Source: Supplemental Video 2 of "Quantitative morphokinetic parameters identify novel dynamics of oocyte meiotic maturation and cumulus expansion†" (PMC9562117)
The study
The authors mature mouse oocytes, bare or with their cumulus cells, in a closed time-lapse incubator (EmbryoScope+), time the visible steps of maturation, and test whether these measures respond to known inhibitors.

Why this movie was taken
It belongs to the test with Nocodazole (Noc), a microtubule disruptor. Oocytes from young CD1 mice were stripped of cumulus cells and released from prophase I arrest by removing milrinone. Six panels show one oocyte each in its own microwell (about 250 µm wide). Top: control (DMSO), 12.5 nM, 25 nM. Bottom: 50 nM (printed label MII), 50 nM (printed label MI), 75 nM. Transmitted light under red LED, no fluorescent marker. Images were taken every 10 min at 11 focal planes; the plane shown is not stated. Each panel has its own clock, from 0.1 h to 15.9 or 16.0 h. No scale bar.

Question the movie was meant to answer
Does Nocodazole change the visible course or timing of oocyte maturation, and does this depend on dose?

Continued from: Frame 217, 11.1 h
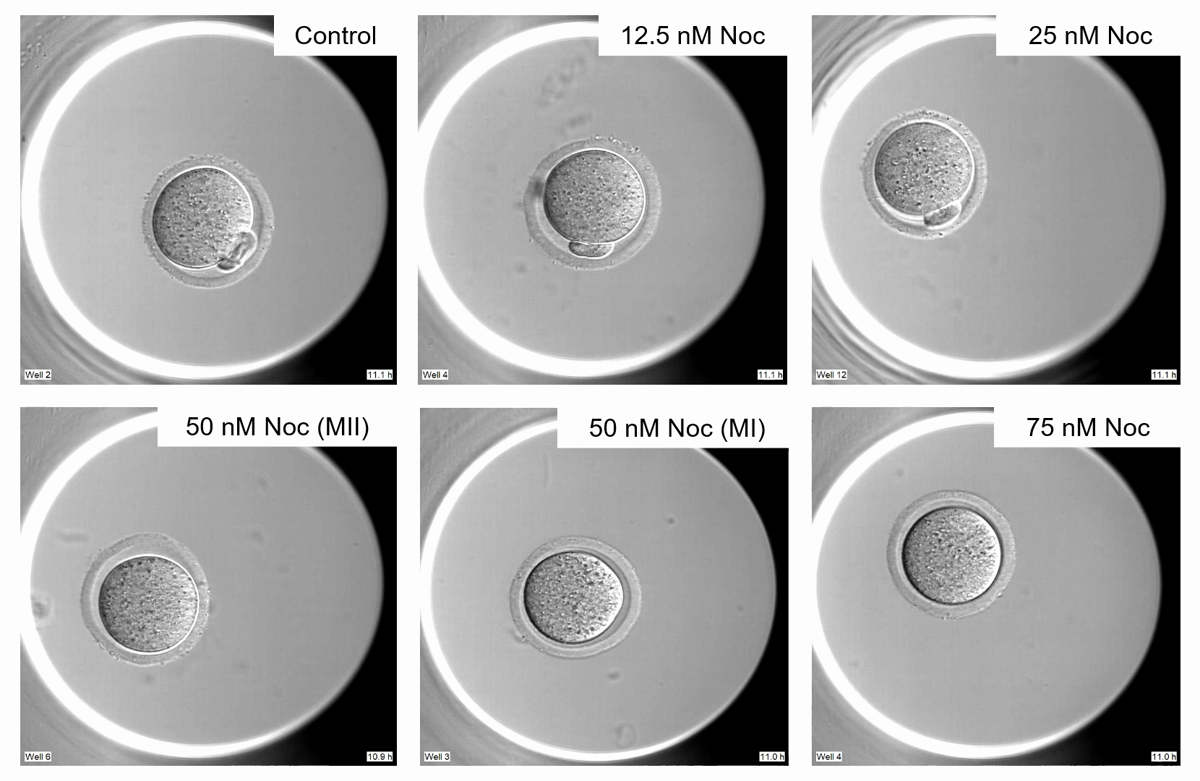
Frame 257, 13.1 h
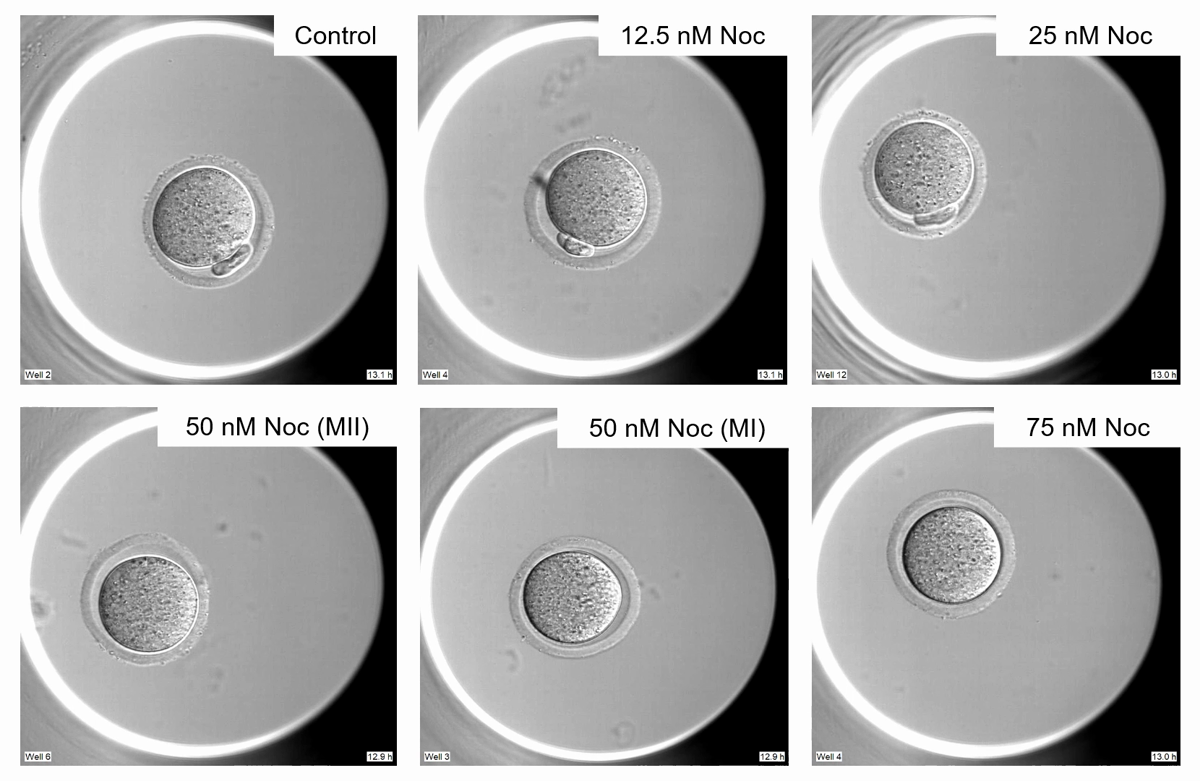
The three divided oocytes have entered a quiet phase, while both 50 nM cells and the 75 nM cell stay undivided at 12.9 to 13.0 h, about 4.7 h after the control's onset. None shows even the cortical blebbing that opened division elsewhere, and none re-forms a nucleus. That fits unattached kinetochores keeping APC/C restrained and CDK1 active. The quiet cortex alone does not prove it: in other work, oocytes whose spindle had been removed by high Nocodazole made no lasting protrusion even when CDK1 was forced off (PMC6168559). Slow checkpoint escape also remains possible. The MI-labelled oocyte loses its taper and is nearly round by 12.9 h, so its cortex recovered without dividing.

All three polar bodies persist. The control's alternates between lobed and smoother outlines before becoming elongated, and the 12.5 nM cap narrows into a compact, unevenly granular body. My earlier idea of steady relaxation was therefore too simple: these small cells may keep contractile activity, although rotation would also change their outlines. The large oocytes re-form no nucleus, consistent with metaphase II arrest, in which EMI2 would hold APC/C inactive.

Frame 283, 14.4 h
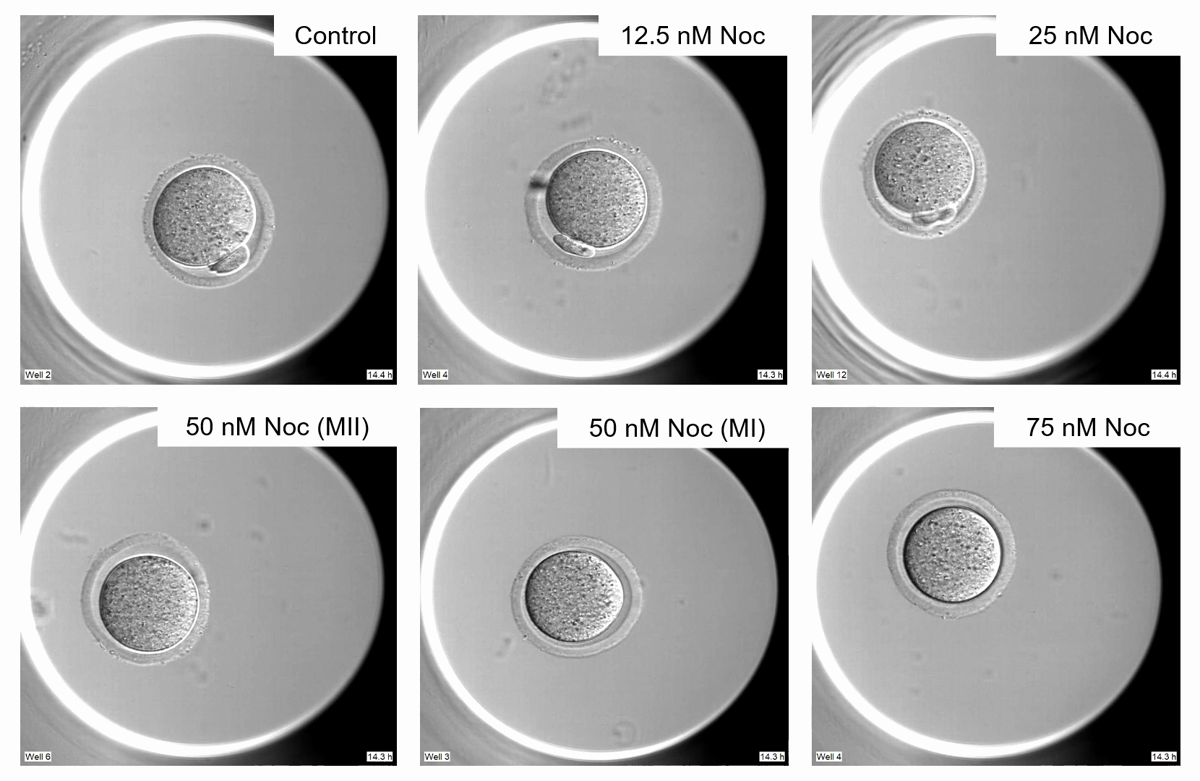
The small polar body cells are still remodelling, while the divided oocytes beside them stay quiet with no visible nucleus. The 25 nM polar body, a smooth oval until 13.0 h, lengthens and pinches into unequal lobes. A rounded lobe stands out from about 13.8 h and is still there at 14.4 h. The control's polar body shifts between elongated and lobed forms and ends fuller and rounder, while the 12.5 nM one flattens into a narrower cap. This supports continuing cortical contractility over simple relaxation, though early degeneration or rotation could contribute. Whether the 25 nM lobes have separated, or contain divided chromosomes, cannot be seen.

Both 50 nM oocytes and the 75 nM cell remain smooth and unfurrowed at 14.3 to 14.4 h, about 6 h after the control's onset. So long a hold probably reflects sustained checkpoint restraint of APC/C at these doses. The MII-labelled cell is the real test: if its label records outcome, it must still divide, which would make its hold a delay rather than an arrest.

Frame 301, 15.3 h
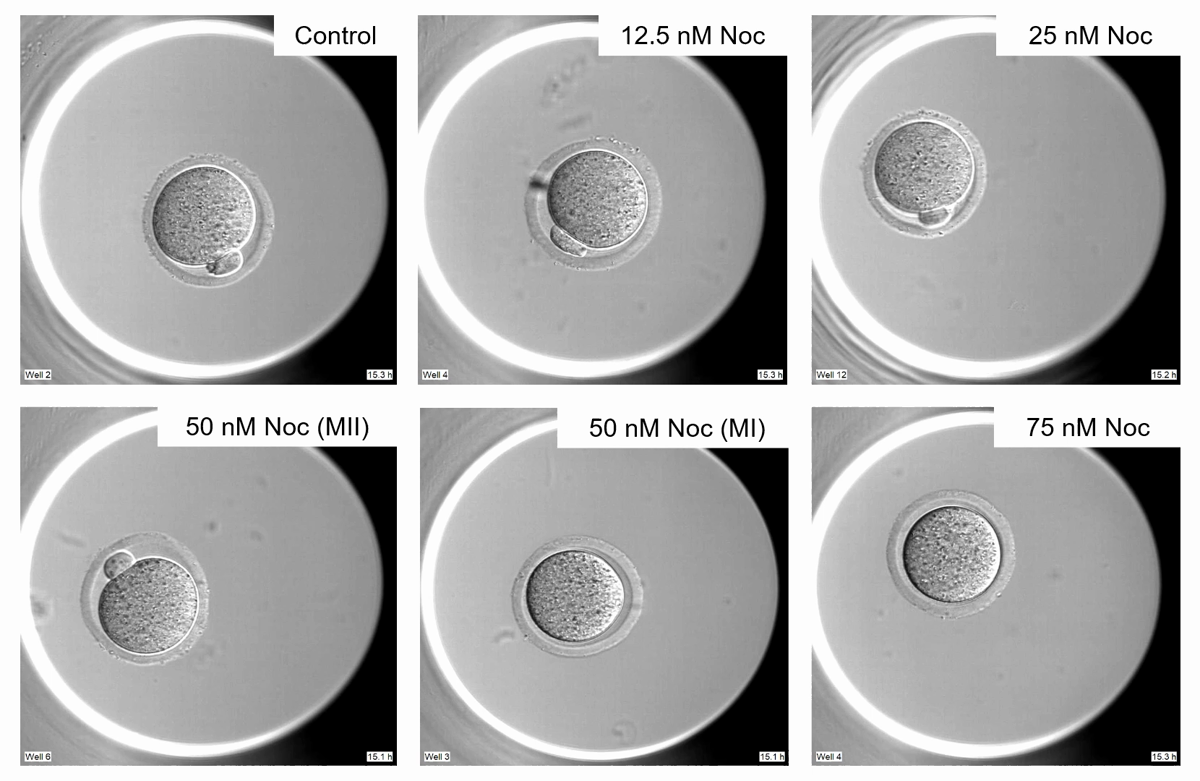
The 50 nM (MII) oocyte finally divides, so its long hold was a delay rather than a permanent arrest. Its cortex is still smooth at 14.9 h; in the next image, at 15.1 h, a rounded, granular polar body with a narrow base already sits in the perivitelline space. This comes nearly 7 h after the control's onset, and no ragged lobes are caught as in the earlier divisions. A slow wait followed by fast division suggests that Nocodazole prolongs prometaphase, after which APC/C activation is abrupt. Some spindle probably remained, because in other work oocytes without one made no lasting protrusion (PMC6168559). Checkpoint slippage is still possible, and accurate segregation cannot be judged: in other work, 19 of 23 CD1 eggs matured in 50 nM Nocodazole were aneuploid (PMC11099657).

The 50 nM (MI) and 75 nM oocytes stay smooth and undivided. The same dose thus gives two outcomes, as expected near a threshold.

The 25 nM polar body's separate lobe is drawn back into one compact body by about 14.8 h, which favours reversible contraction over fragmentation; the control's and 12.5 nM bodies also become fuller.

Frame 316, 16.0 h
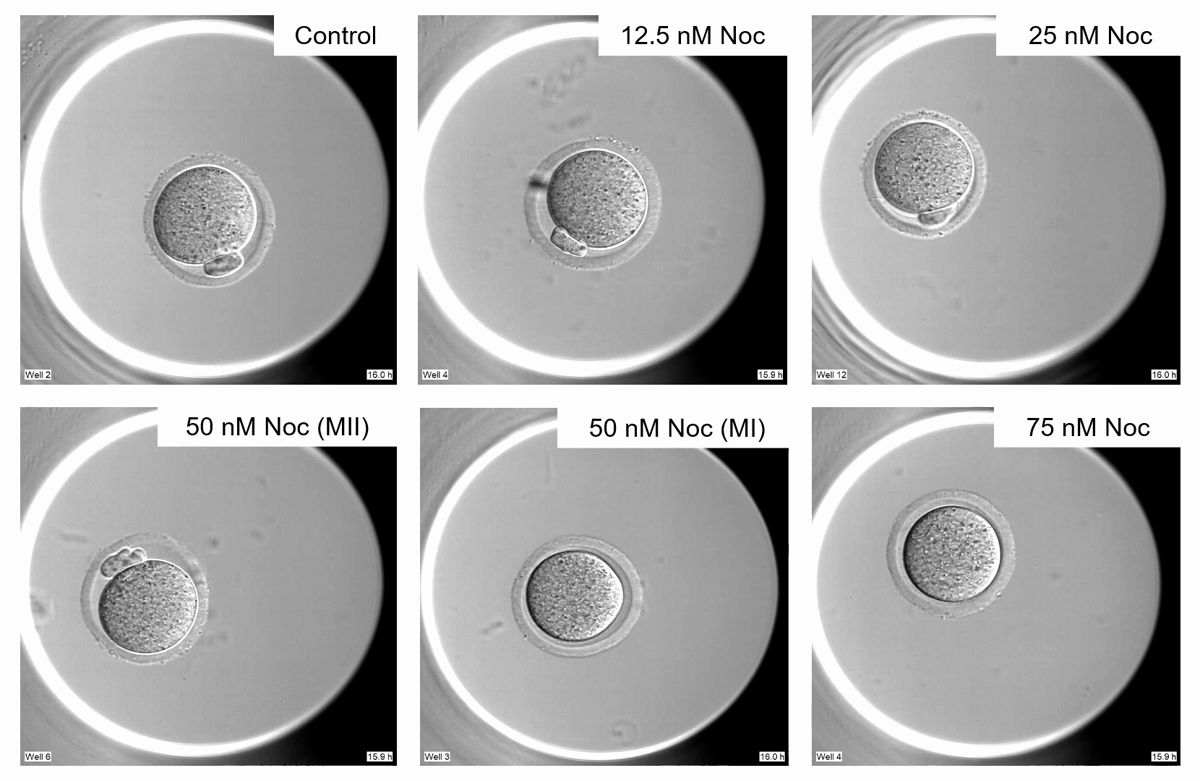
The newly divided 50 nM (MII) oocyte keeps its polar body, which makes true extrusion more likely. That body is round at 15.1 h, then elongates along the oocyte and breaks into several lobes by about 15.7 to 15.9 h. Its cortex is probably still contractile after cytokinesis, as in the older polar bodies: the control's broadens into an oval and the 12.5 nM one becomes lobed with a waist, while the 25 nM one changes little. Early fragmentation is possible, and a lobed outline says nothing about whether chromosomes segregated correctly.

The 50 nM (MI) and 75 nM oocytes end smooth and undivided, over 7 h after the control began dividing. In these cells, Nocodazole leaves nuclear breakdown intact and gives no visible delay up to 25 nM, delay or failure at 50 nM, and failure at 75 nM within 16 h. Persistent spindle checkpoint signalling best explains this dose threshold, but one or two oocytes per dose cannot establish it, and later division remains possible.

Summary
These mouse oocytes leave prophase I when loss of milrinone presumably lets cAMP fall and CDK1 activate. All six start with a germinal vesicle (0.1 h) and lose its nucleolus between about 0.6 and 1 h, at every dose. The spindle, which cannot be followed here, should then assemble over several hours while the spindle checkpoint restrains APC/C. From about 2.3 h in the control, and mainly 3.6 to 7 h in others, several oocytes flatten or taper and later re-round, probably because Mos/MAPK signalling softens the cortex. The 12.5 nM oocyte begins extruding its polar body by 8.1 h, the control by 8.3 h and the 25 nM oocyte by about 8.5 h. Their polar bodies persist and no nucleus re-forms, consistent with metaphase II arrest. The 50 nM (MII) oocyte stays unfurrowed until 14.9 h and has a complete polar body at 15.1 h. The 50 nM (MI) and 75 nM oocytes remain undivided at 16 h, most likely held by checkpoint signalling from poorly attached chromosomes.

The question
Partly. In these oocytes, Nocodazole affects polar body extrusion but not nuclear breakdown, and the effect appears above 25 nM. The 0.1 and 3.0 h frames bracket nuclear breakdown at all doses. At 10.0 h, only the control, 12.5 nM and 25 nM oocytes have polar bodies. By 16.0 h, one 50 nM oocyte has divided, nearly 7 h late, while the other and the 75 nM oocyte have not. This fits a threshold near 50 nM, with delay shading into failure. All 16 untreated bare oocytes filmed for the same study have a polar body by about 9.5 h, so natural variation is a weak explanation. Other work on CD1 oocytes agrees: nuclear loss came at about 0.9 h with or without drug, and polar bodies separated at 8.8, 9.3 and 12.3 h in control, 25 nM and 50 nM (PMC11099657). With one or two oocytes per dose, possibly chosen for their outcome, the movie cannot give rates. It also does not show spindles, checkpoint activity or permanent arrest.

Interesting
The oocyte cortex deforms during meiosis I and recovers without division. The 50 nM (MI) oocyte is tapered at 6.1 h and nearly round by 12.9 h. Cortical tension may follow a timer separate from APC/C. I am confident in the shape change but less so in its cause; zona contact may contribute. Micropipette aspiration and myosin II imaging in zona-free oocytes, with or without Mos/MAPK inhibition, would test this.

Polar bodies keep changing shape for hours, and the 25 nM one forms a lobe and retracts it (13.8 to about 14.8 h). Reversibility suggests lasting contractility, although rotation could mimic it. Live actin and membrane imaging, with a ROCK inhibitor, would separate these.

The delayed 50 nM oocyte divides abruptly after its long hold. This could be genuine checkpoint satisfaction or slippage, and I cannot tell which. Some spindle probably remained, since oocytes without one make no lasting protrusion (PMC6168559), but a polar body does not mean correct segregation: 19 of 23 eggs matured in 50 nM were aneuploid in other work (PMC11099657). Imaging MAD2 and securin reporters, adding an MPS1 inhibitor during the hold, and counting chromosomes afterward would distinguish them.

